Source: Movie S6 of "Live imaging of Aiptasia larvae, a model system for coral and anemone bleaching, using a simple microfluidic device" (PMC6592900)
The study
The authors build a microfluidic device that holds swimming larvae of the sea anemone Aiptasia (Exaiptasia pallida) in triangular traps under constant flow, so that live larvae and the symbiotic algae inside them can be imaged over long periods.

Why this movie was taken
It follows one larva, previously infected with algae (Symbiodinium clade A), in seawater with 25 µM DCMU (Diuron), a photosystem II inhibitor tested as an environmental stressor. The DCMU trials used 35 µL/min flow; larvae were 3–5 days old at the start of experiments. Single panel: transmitted light in grey, algal chlorophyll autofluorescence in false colour (Green Fire Blue lookup table: blue dimmer, green to yellow brighter). The dark straight lines are the walls of the trap, with its narrow aperture at left. Spinning disk confocal, 20X; z-stacks were acquired, and movies are generally shown as a mid-plane slice. About 50 frames; no clock is printed and the frame interval is not stated. Scale bar 100 µm (printed in the first frame).

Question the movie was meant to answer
How do the larva and its algae behave over time in the presence of DCMU?

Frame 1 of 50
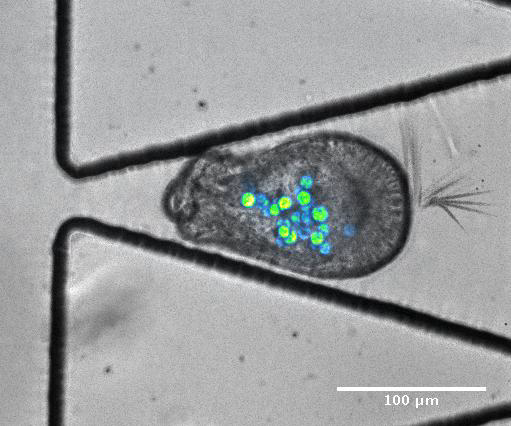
The system is a partnership between a ciliated *Aiptasia* larva and photosynthetic algae. The larva has an outer ectoderm, whose cilia normally propel it, and an inner endoderm around a gastric cavity. In this symbiosis, algae swallowed through the mouth are taken up by endodermal cells [PMC4726165], where they live in membrane-bound symbiosomes, passing sugars to the host and receiving inorganic carbon and nutrients.

DCMU occupies the plastoquinone (QB) site of photosystem II, so electrons cannot leave the reaction centre. Carbon fixation falls, and absorbed light goes increasingly to fluorescence and heat. Whether damaging reactive oxygen follows is unsettled: five symbiont types treated for 4 h showed none [PMC5628609]. The experiment asks whether the algae then lose chlorophyll, move or leave, and whether the host deteriorates.

At the start, the larva is intact, about 165 µm long, with a smooth ectodermal border holding radially arranged rods, probably nematocysts. Its narrow, folded end toward the aperture is probably oral; the filaments fanning beyond the blunt end are probably the aboral apical tuft. Roughly twenty algae, each 8–10 µm across, cluster centrally and still contain chlorophyll. Dim ones may simply lie out of focus, so brightness differences need not mean bleaching. A flat view cannot show which algae are inside endodermal cells and which are free in the cavity. No effect of DCMU can be judged yet.

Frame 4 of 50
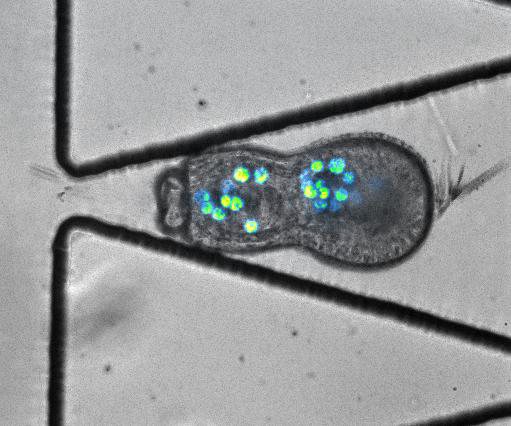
The larva is actively changing shape. It lengthens from about 165 to 185 µm, and a shallow narrowing in the third frame deepens into a waist about 60 µm wide by the fourth. These are snapshots, probably about five minutes apart, so they show net changes and not one continuous movement. The waist stands clear of the trap walls, so squeezing by the walls cannot easily explain it. In cnidarians, epitheliomuscular cells contract circularly against the gastric fluid. Something similar probably narrows the midbody here, displacing fluid and soft tissue toward both ends.

The algae separate into groups on either side of the waist. Free algae could be pushed apart in the cavity, while endodermal cells could carry internalised ones; the frames cannot separate these. The narrow end rounds into a lip-like collar with a transverse fold, supporting its oral identity, while the apical tuft keeps changing posture.

Chlorophyll remains strong in both groups, with no clear bleaching or expulsion. The shape change is probably ordinary behaviour: trapped larvae in plain seawater in the same study form similar waists and can lengthen by about a third within minutes.

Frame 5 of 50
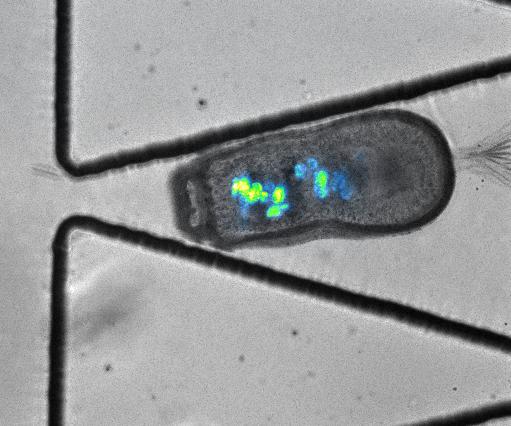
The larva has eased out of its contraction. The aboral bulb slims from about 90 to 80 µm and the deep waist flattens to a shallow dent, most obvious on one flank, while the body lengthens slightly. The waist itself widens only a little, so the tissue is mostly redistributing, probably as circular contraction relaxes and gastric fluid evens out. Full recovery by the next frame favours muscular activity over lasting damage, although the gap between frames is too long to time the relaxation.

The larva also sits some 10 µm further from the aperture and has pivoted, its apical tuft now fanning straight from the aboral pole. Planulae swim aboral end first [PMC12225738], so cilia may be driving this, although elongation contributes.

The algae remain inside in two groups, now gathered nearer the midline. This probably combines rolling about the long axis with internal rearrangement. The aboral algae look dimmer, but a shifted focal plane explains that as well as chlorophyll loss would; stretched outlines and a doubled flank suggest movement while the frame was being acquired, not algal division. Neither expulsion nor bleaching is evident.

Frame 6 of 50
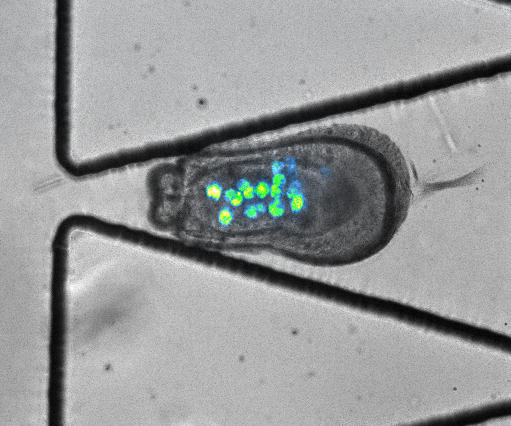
The larva is now shorter and nearer the aperture. Its length falls from about 185 to 170 µm while the aboral end broadens again, as expected if longitudinal epitheliomuscular fibres contract around a nearly constant volume of tissue and gastric fluid. The aboral pole retreats about twice as far as the oral end advances, so drift in the flow cannot explain everything. The oral collar rounds up behind a sharper neck, through muscular pinching, wedging between the walls, or both.

The gap between the algal groups has closed, consistent with their separation being a reversible effect of body shape. Algae toward the aboral side that looked dim now appear round and strongly fluorescent, favouring the focus explanation over chlorophyll loss. No expulsion is visible.

The granular crescent outside the dark aboral contour is probably the same aboral end recorded in a second position, because the larva swung while the exposures making up this frame were taken. It is therefore a sign of motility and not of peeling tissue. The apical tuft has gathered into a narrow bundle.

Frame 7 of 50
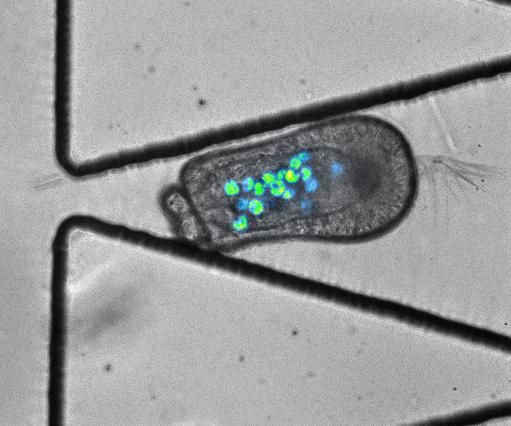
The larva is pivoting and relaxing its pinched oral region, with little further shortening. The pronounced neck gives way to broad oral shoulders, and the collar flattens into a small, tilted lip against one wall. Partial retraction of the oral tissue could explain this, but rolling could also turn part of the collar out of the plane. The aboral end stays about 80 µm wide, so the body becomes more evenly cylindrical.

The outer crescent has gone and the ectoderm shows one smooth, continuous border with radial texture, further evidence against tissue peeling. The apical tuft has splayed again; its apparent separation from the pole may reflect focus or movement.

The algae now form an oblique band that follows the tilted body, all within the inner tissue boundary. Patchy fluorescence within single algae probably reflects lobed chloroplasts. The brightest signals are somewhat weaker, but changes in depth could account for this, so neither bleaching nor expulsion is established.

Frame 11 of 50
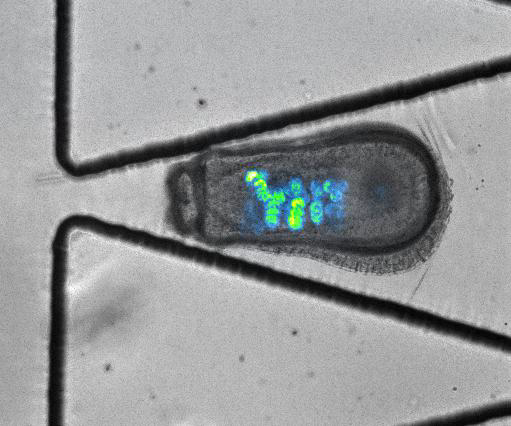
The larva remains motile and contractile, rocking within the trap with its oral end as a rough pivot. Across these frames it lies along one wall, then nearly straight along the trap axis. Ciliary beating probably drives this, with flow and wall contact steering it. A shallow dent in one flank deepens and then largely smooths out, and the oral collar rounds and tilts before broadening to sit between both walls, so muscular shape change also continues.

The crescent with radial texture has returned along the aboral flank. The algae are now stretched or doubled across the body, roughly in the direction of that offset, as expected if the larva swung between successive exposures of the same frame. The chains are therefore repeated images and not evidence of algal division.

Fewer algae are distinct midway, but many are visible again by the end and none appears outside, arguing against expulsion. Strong chlorophyll fluorescence persists, so there is no clear bleaching, although fluorescence alone cannot show that photosynthesis is intact under DCMU.

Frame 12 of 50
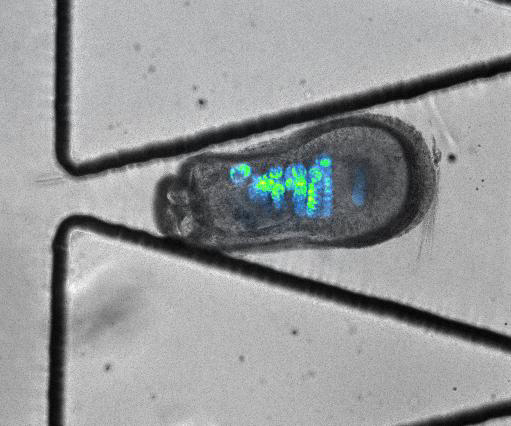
The larva is still swinging and reshaping in DCMU, although its vigour before the drug was not recorded. It lies roughly 8 µm nearer the aperture while its aboral half rocks back toward the opposite wall. A waist re-forms, most clearly as a dent in one flank, and the aboral end rounds into a bulb. The oral collar becomes a rounded, tilted lip behind a sharp groove, so circular muscle contraction, wedging against the wall, or both are probably at work again.

The algae record the swing: those near the oral end stay fairly round, while several further aborally become evenly beaded columns across the body. This fits a body pivoting near its mouth between successive exposures, and supports reading the chains as repeated images of single algae rather than dividing ones.

Fewer algae reach peak brightness, but the smearing spreads their signal, so chlorophyll loss cannot be inferred. The dark specks near the aboral pole show no chlorophyll fluorescence, giving no evidence of algal expulsion.

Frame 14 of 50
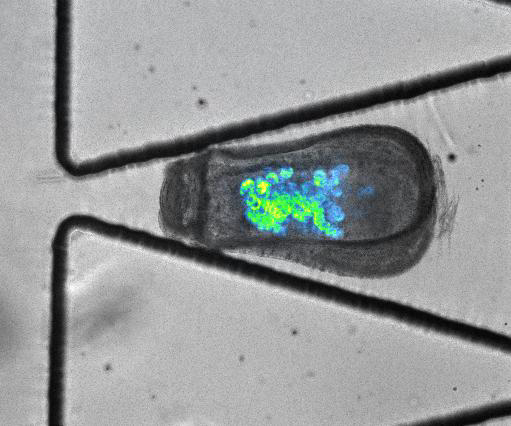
The larva keeps swinging and reshaping its mouth region, so its ciliary and contractile systems still appear to be working in DCMU. It lies against one wall in frame 13 and nearer the trap axis in frame 14. The narrow, tilted oral collar broadens into a blunt cap spanning both walls, behind a dark transverse groove. Relaxation of the pinched oral tissue probably contributes, though rolling and wedging could too. The apical tuft fans out sharply, then folds close to the aboral pole.

In frame 13, acquired while the body was steadier, the beaded columns resolve into about fifteen to twenty separate round algae, strong support for repeated images rather than division. One bright alga sits at the inner tissue boundary, where an endodermal host cell would lie, but a flat view cannot prove uptake. In frame 14 the body swings again, signals overlap and the outer crescent reappears on the opposite flank. The larger fluorescent area is therefore not evidence of proliferation or added chlorophyll. Neither bleaching nor expulsion is evident.

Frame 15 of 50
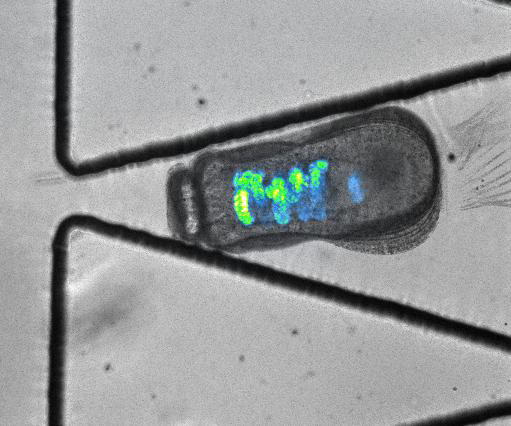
The larva is still swinging about its wedged oral end, and its mouth region is reshaping again. The aboral half rocks about 10 µm toward one wall, while the whole body backs a few micrometres from the aperture with almost no change in length. This fits ciliary thrust, since these larvae swim aboral end first, rather than a longitudinal contraction. The waist returns as a dent in the flank facing away from that wall, and the oral cap tightens into a narrow lip behind a deeper groove, probably through circular contraction helped by wedging. The apical tuft unfolds into a broad fan.

The aboral crescent now breaks into several parallel contours, and the algae stretch across the body in the same direction. That strengthens the reading of motion during acquisition. The algae therefore look fewer and more separated without evidence of loss: the most oral ones keep strong chlorophyll fluorescence, and none lies outside the larva. The dim aboral alga was already faint, so it does not indicate new bleaching.

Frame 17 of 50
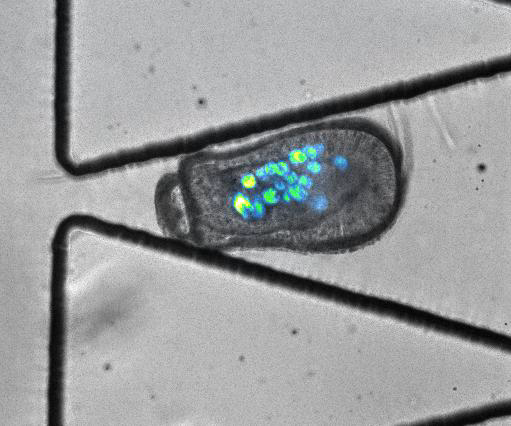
The larva swings hard in frame 16, then is shorter and steadier in frame 17. It first lengthens slightly, with its waist drawn in on both flanks and its aboral half sweeping so far that several contours overlap. By the next frame it is about a tenth shorter, with the waist nearly gone and broad shoulders behind a smaller, tilted oral lip. The aboral pole retreats much further than the oral end advances, so longitudinal muscle contraction probably dominates over drift, although the swept outline blurs the starting length. The oral tissue is pushed further between the walls, which may help pin the body; a lull in ciliary thrust could also explain the steadiness. The apical tuft folds against the aboral flank.

The algal columns resolve into about twenty round cells, close to the starting number, all inside the larva and still containing chlorophyll. Many form two loose rows, as algae lining opposite sides of the endoderm might, although this view cannot prove uptake. Dim, soft-edged aboral algae are probably out of focus, so DCMU has caused no evident expulsion or bleaching.

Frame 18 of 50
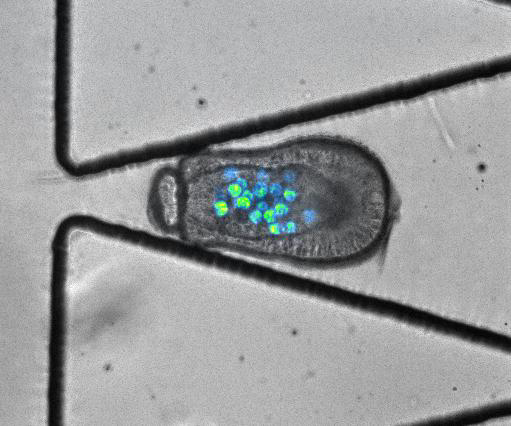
The larva has swung back toward the trap axis and holds a steadier, pear-shaped posture, its oral half slimmer than its rounded aboral half. It moves a few micrometres toward the aperture and shortens only slightly, so pivoting, with flow and wall contact helping, probably explains more of this change than another strong contraction. The oral lip straightens into a nearly symmetrical cap between both walls. The apical tuft now bends toward the opposite flank, with a small cone at its base.

The steadier body reveals the inner tissue boundary clearly, with about twenty round algae inside it. Their two loose rows become one broad cluster, probably through rolling plus some shift of endoderm or gastric contents. Its centre lies slightly nearer the mouth than before, at about 46% of body length instead of 53%, but this is within the range of earlier frames. Several dim algae lie along one inner margin, where endodermal hosts would be, though uptake remains unproven.

Fewer algae reach peak fluorescence, but less overlap and altered depth could explain this. Neither chlorophyll loss nor expulsion is evident.

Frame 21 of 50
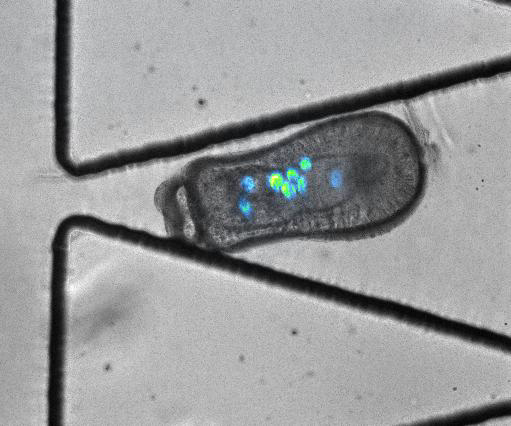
The larva expels about half its algae through its mouth. In frame 19, about a dozen lie just beyond the oral lip and in the aperture, while about seven remain inside, roughly matching the earlier twenty. The authors place this expulsion at 95 min, which puts frames about five minutes apart, so its exact duration is unseen. The body is more waisted at that moment, so muscular contraction probably squeezes gastric fluid out, perhaps aided by wedging.

The expelled algae stay sharp and grouped during acquisition despite the flow through the aperture, so something, possibly mucus, probably holds them briefly. By frame 20 only a trace remains downstream. Such a burst suggests that many were already free in the gastric cavity or only loosely held, but release from host cells could also have happened between frames. The algae had not gathered unusually near the mouth beforehand. The survivors first lie along both inner margins, as endodermal residents would.

The expelled algae are round and strongly fluorescent, so the larva is losing whole cells rather than pigment; a dark body among them may be debris or a degraded alga. DCMU may have triggered this, but matched untreated larvae are needed to show that. Afterward the larva lengthens and lies toward one wall, still retaining eight or nine visible algae.

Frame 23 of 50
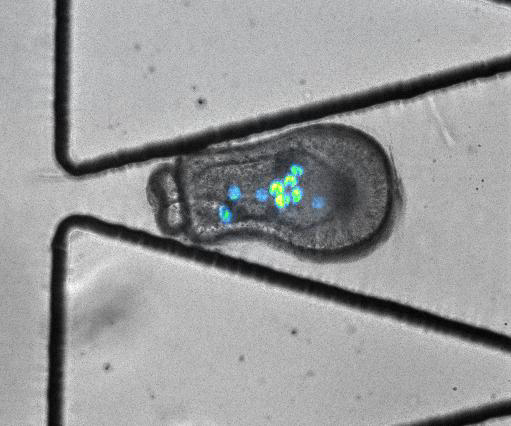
The larva contracts again after its expulsion, but this time keeps its algae. It shortens by about a tenth, mostly by frame 22, when the oral flank buckles sharply against one wall. The aboral pole retreats about four times as far as the mouth advances, consistent with longitudinal muscle contraction pulling against a wedged oral end. By frame 23 the aboral half has swollen into a bulb behind a one-sided waist, probably as circular contraction displaces gastric fluid, and the oral collar has rounded into two lobes. The apical tuft fans widely, then folds against the pole.

About nine or ten algae remain visible, with none outside. Six or so in the midbody keep nearly the same neighbours throughout this reshaping, as if anchored in endoderm; a mucus-bound clump could behave similarly. That fits the idea that the earlier burst removed mainly loose algae. Those retained still fluoresce strongly, so chlorophyll loss is not evident, and the host remains vigorous.

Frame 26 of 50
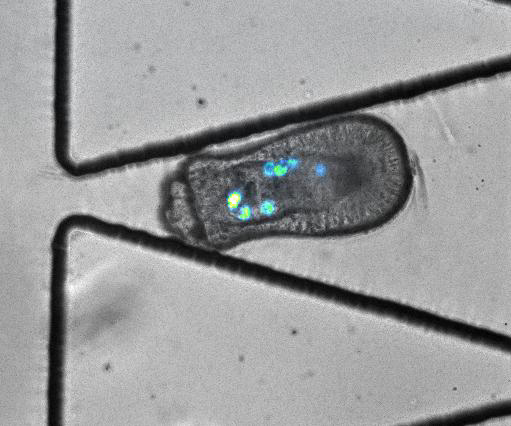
The larva is probably rolling about its long axis, carrying its remaining algae with it. The midbody cluster at frame 23 gives way at frame 24 to two groups, a trio toward the mouth and a tighter group along the opposite inner margin. The cluster returns at frame 25 and both groups at frame 26, with a dim aboral alga in every frame. Algae drifting freely in gastric fluid would hardly restore such patterns, so this strengthens the case for endodermal anchoring and weakens the single mucus-clump alternative, though it does not prove uptake. The visible count falls to about seven, then recovers and falls again, so hidden algae explain it better than further expulsion.

The larva also relaxes, lengthening by about a tenth at frame 25, mainly at its aboral pole, while the bulb slims. It then shortens slightly as its mouth retreats 7–8 µm from the aperture and the two-lobed collar flattens into a tilted cap. Strong chlorophyll fluorescence and intact ectoderm persist in DCMU.

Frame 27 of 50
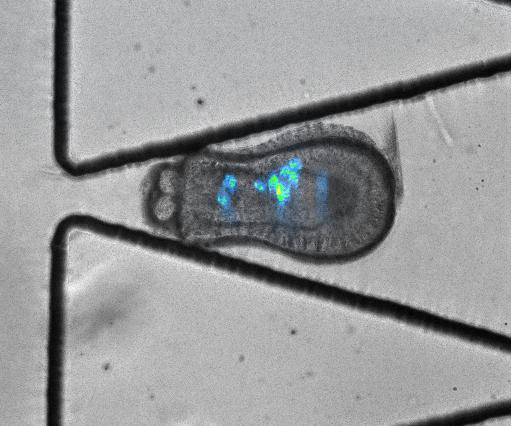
The larva slides about 12 µm deeper toward the aperture while its waist draws in again. Both poles advance by nearly the same distance, so its length barely changes. That favours flow pushing the body as ciliary thrust eases or redirects, rather than another longitudinal contraction. Its aboral half swings away from one wall into a rounder bulb, and the tilted oral cap narrows into two pale, rounded lobes, probably lip tissue on either side of the mouth pinched by circular muscle, wedging, or both.

The algae do not advance with the outer body. They end up roughly 6–12 µm nearer the aboral pole, which would fit the narrowing oral half displacing endoderm and gastric fluid backward. The dim aboral alga shifts too, though rolling contributes to the new arrangement.

Motion stretches the algae and doubles one flank, so the larger central cluster is not growth, and the weaker mouthward signals are not evidence of bleaching. This contraction expels no visible algae.

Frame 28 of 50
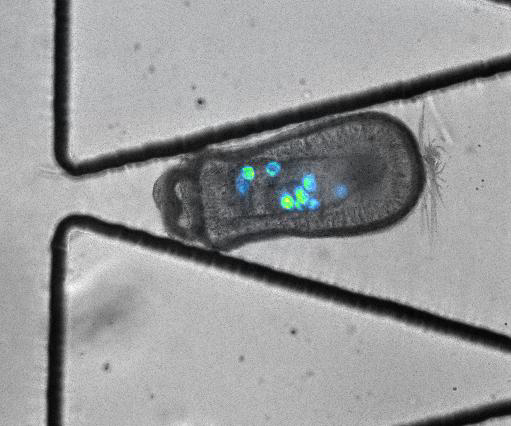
The larva relaxes and backs away from the aperture, partly undoing its last contraction. Its mouth retreats about 8 µm but its aboral pole about 20 µm, so the body lengthens by roughly 7% while swinging against one wall. The waist flattens as the bulb slims, as expected if circular muscle relaxes in the midbody and gastric fluid evens out. Ciliary thrust probably adds the backward movement.

The algae shift about 12 µm aborally, between the displacements of the two poles, as cells carried in stretching endoderm would. The main cluster also crosses the midline, probably because the larva rolls. With the body steadier, the smears resolve into about nine round algae, matching the earlier count, so none has evidently been lost. One appears as a ring, consistent with a peripheral chloroplast around a non-fluorescent centre rather than bleaching.

The two pale oral lobes now form one tilted crescent, so they may be one fold seen in section rather than separate lips.

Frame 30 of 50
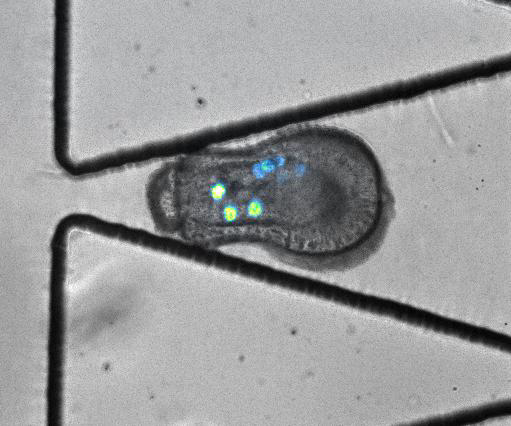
The larva contracts strongly along its length while rolling about its long axis. It is roughly 13% shorter after two frames; the aboral pole retreats about 30 µm but the mouth advances only 5–6 µm, pointing to longitudinal epitheliomuscular contraction against the wedged oral end. The aboral half swells into a bulb, probably as gastric fluid and tissue redistribute, and the apical tuft folds against the body.

The algae move with the tissue. The mouthward trio shifts least, the midbody group more and the dim aboral alga almost as far as the pole, a gradient expected of cells carried in shortening endoderm. Trio and group also swap sides while keeping their neighbours, strengthening the case for rolling and anchoring, though not proving uptake. The trio brightens as the group dims, probably through changed depth rather than bleaching. About eight algae remain visible, with none outside.

The outer crescent returns on one flank although the algae look round. The body probably swung only during part of the acquisition, with each alga in focus too briefly to be drawn out.

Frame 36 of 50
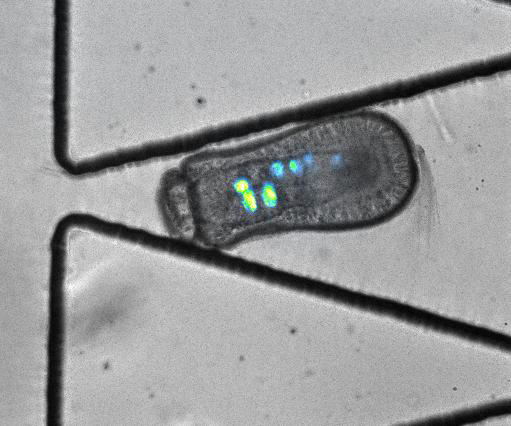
The larva keeps rolling about its long axis for most of this interval, then relaxes and lengthens. Ciliary beating probably drives the roll, as planulae commonly spin while swimming. The mouthward trio and midbody group swap sides and brightness, nearly recovering their starting arrangement by frame 36. Frames 31 and 34 also almost match, which drifting cells would rarely achieve, further supporting anchoring in endoderm. Since each group dims and brightens reversibly, depth explains this better than chlorophyll loss. Seven to ten algae are visible, with none outside.

The oral collar repeats too: an oval in frames 31 and 34, two lobes in frames 32 and 35. I therefore relied too much on pinching and wedging for some earlier collar changes; rolling past an asymmetrical fold probably explains part of them.

The body lengthens by about 12%, mostly in the final step, as its bulb slims and it backs from the aperture, consistent with longitudinal muscle relaxing and renewed ciliary thrust. Motion probably stretches the trio. The host remains vigorous in DCMU.

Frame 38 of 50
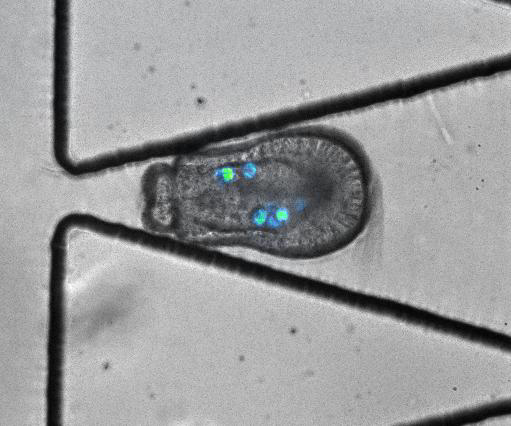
The larva contracts sharply, then lies nearer the aperture and turned about its long axis. By frame 37 it has shortened by roughly 12%, but this time the mouth withdraws about 10 µm as the aboral pole moves in by a similar amount. The oral end is therefore not always a fixed anchor, and longitudinal muscle probably draws both ends together. One flank buckles into a notch clear of the wall, and the collar crumples into a tilted lip. By frame 38 the body has moved about 20 µm mouthward at nearly constant length, as flow would carry it if ciliary thrust eased. The notch opens out, leaving a pear shape.

The mouthward trio and midbody group swap sides, with the dim aboral alga still beside the group. Half a roll would produce this, plus any number of whole turns: untreated larvae in the same study turn in well under a minute, far less than the gap between frames. Both lie along the inner tissue margins, where endodermal hosts would be. Seven or eight algae remain visible, so even this squeeze expels none evidently. The trio's dimming fits its earlier reversible changes with depth, not established bleaching.

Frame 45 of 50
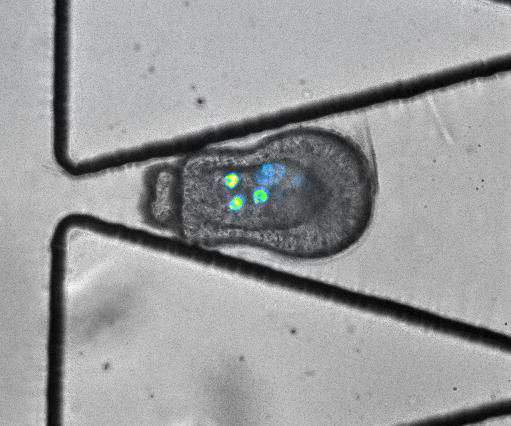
The larva has settled into a spell of rolling about its long axis, probably driven by its cilia, with its mouth lodged between both walls and its length almost unchanged. Three views of the algae recur. The mouthward trio brightens in frames 39 and 45 while the midbody group fades, the two face each other across the inner margins in frames 38, 40 and 43, and the group brightens while the trio fades in frames 41 and 44. Such repetition is strong evidence that the two sets are held on opposite sides of the gut lining, though it cannot prove they lie within host cells. The sampling is too sparse to give the roll's speed or direction.

At frame 41 about nine algae are visible at once, matching the post-expulsion count, so the retained population has held and depth still explains its dimming. Chlorophyll remains strong.

The waist deepens modestly, probably through circular muscle tone and the walls. Fewer strong contractions could reflect wedging, rest or early DCMU effects; this interval cannot separate them.

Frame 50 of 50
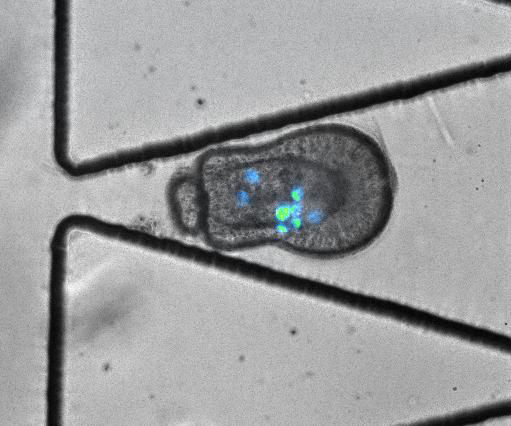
The larva is still rolling about its long axis and now also backs out of the aperture, so the preceding spell of wedging was not a loss of motility. Its mouth retreats just under 20 µm and its aboral pole about 13–15 µm, with a brief slide back at frame 48. Renewed ciliary thrust with very slight shortening (about 3%) would explain this.

The midbody group, five or six algae with a dim aboral neighbour, returns in nearly the same pattern at frames 46 and 50, again as expected of cells held in the gut lining. The mouthward trio is less stable: its most aboral member leaves that position after frame 47, perhaps shifting aborally or out of focus. Eight or nine algae remain visible, with strong chlorophyll and none outside.

Granular material without chlorophyll fluorescence gathers beside the mouth by frame 49, possibly mucus, shed host material or flow-borne debris.

Overall, the movie shows one burst of algal expulsion, a retained population without clear bleaching, and a vigorous host. Matched untreated larvae are needed to implicate DCMU.

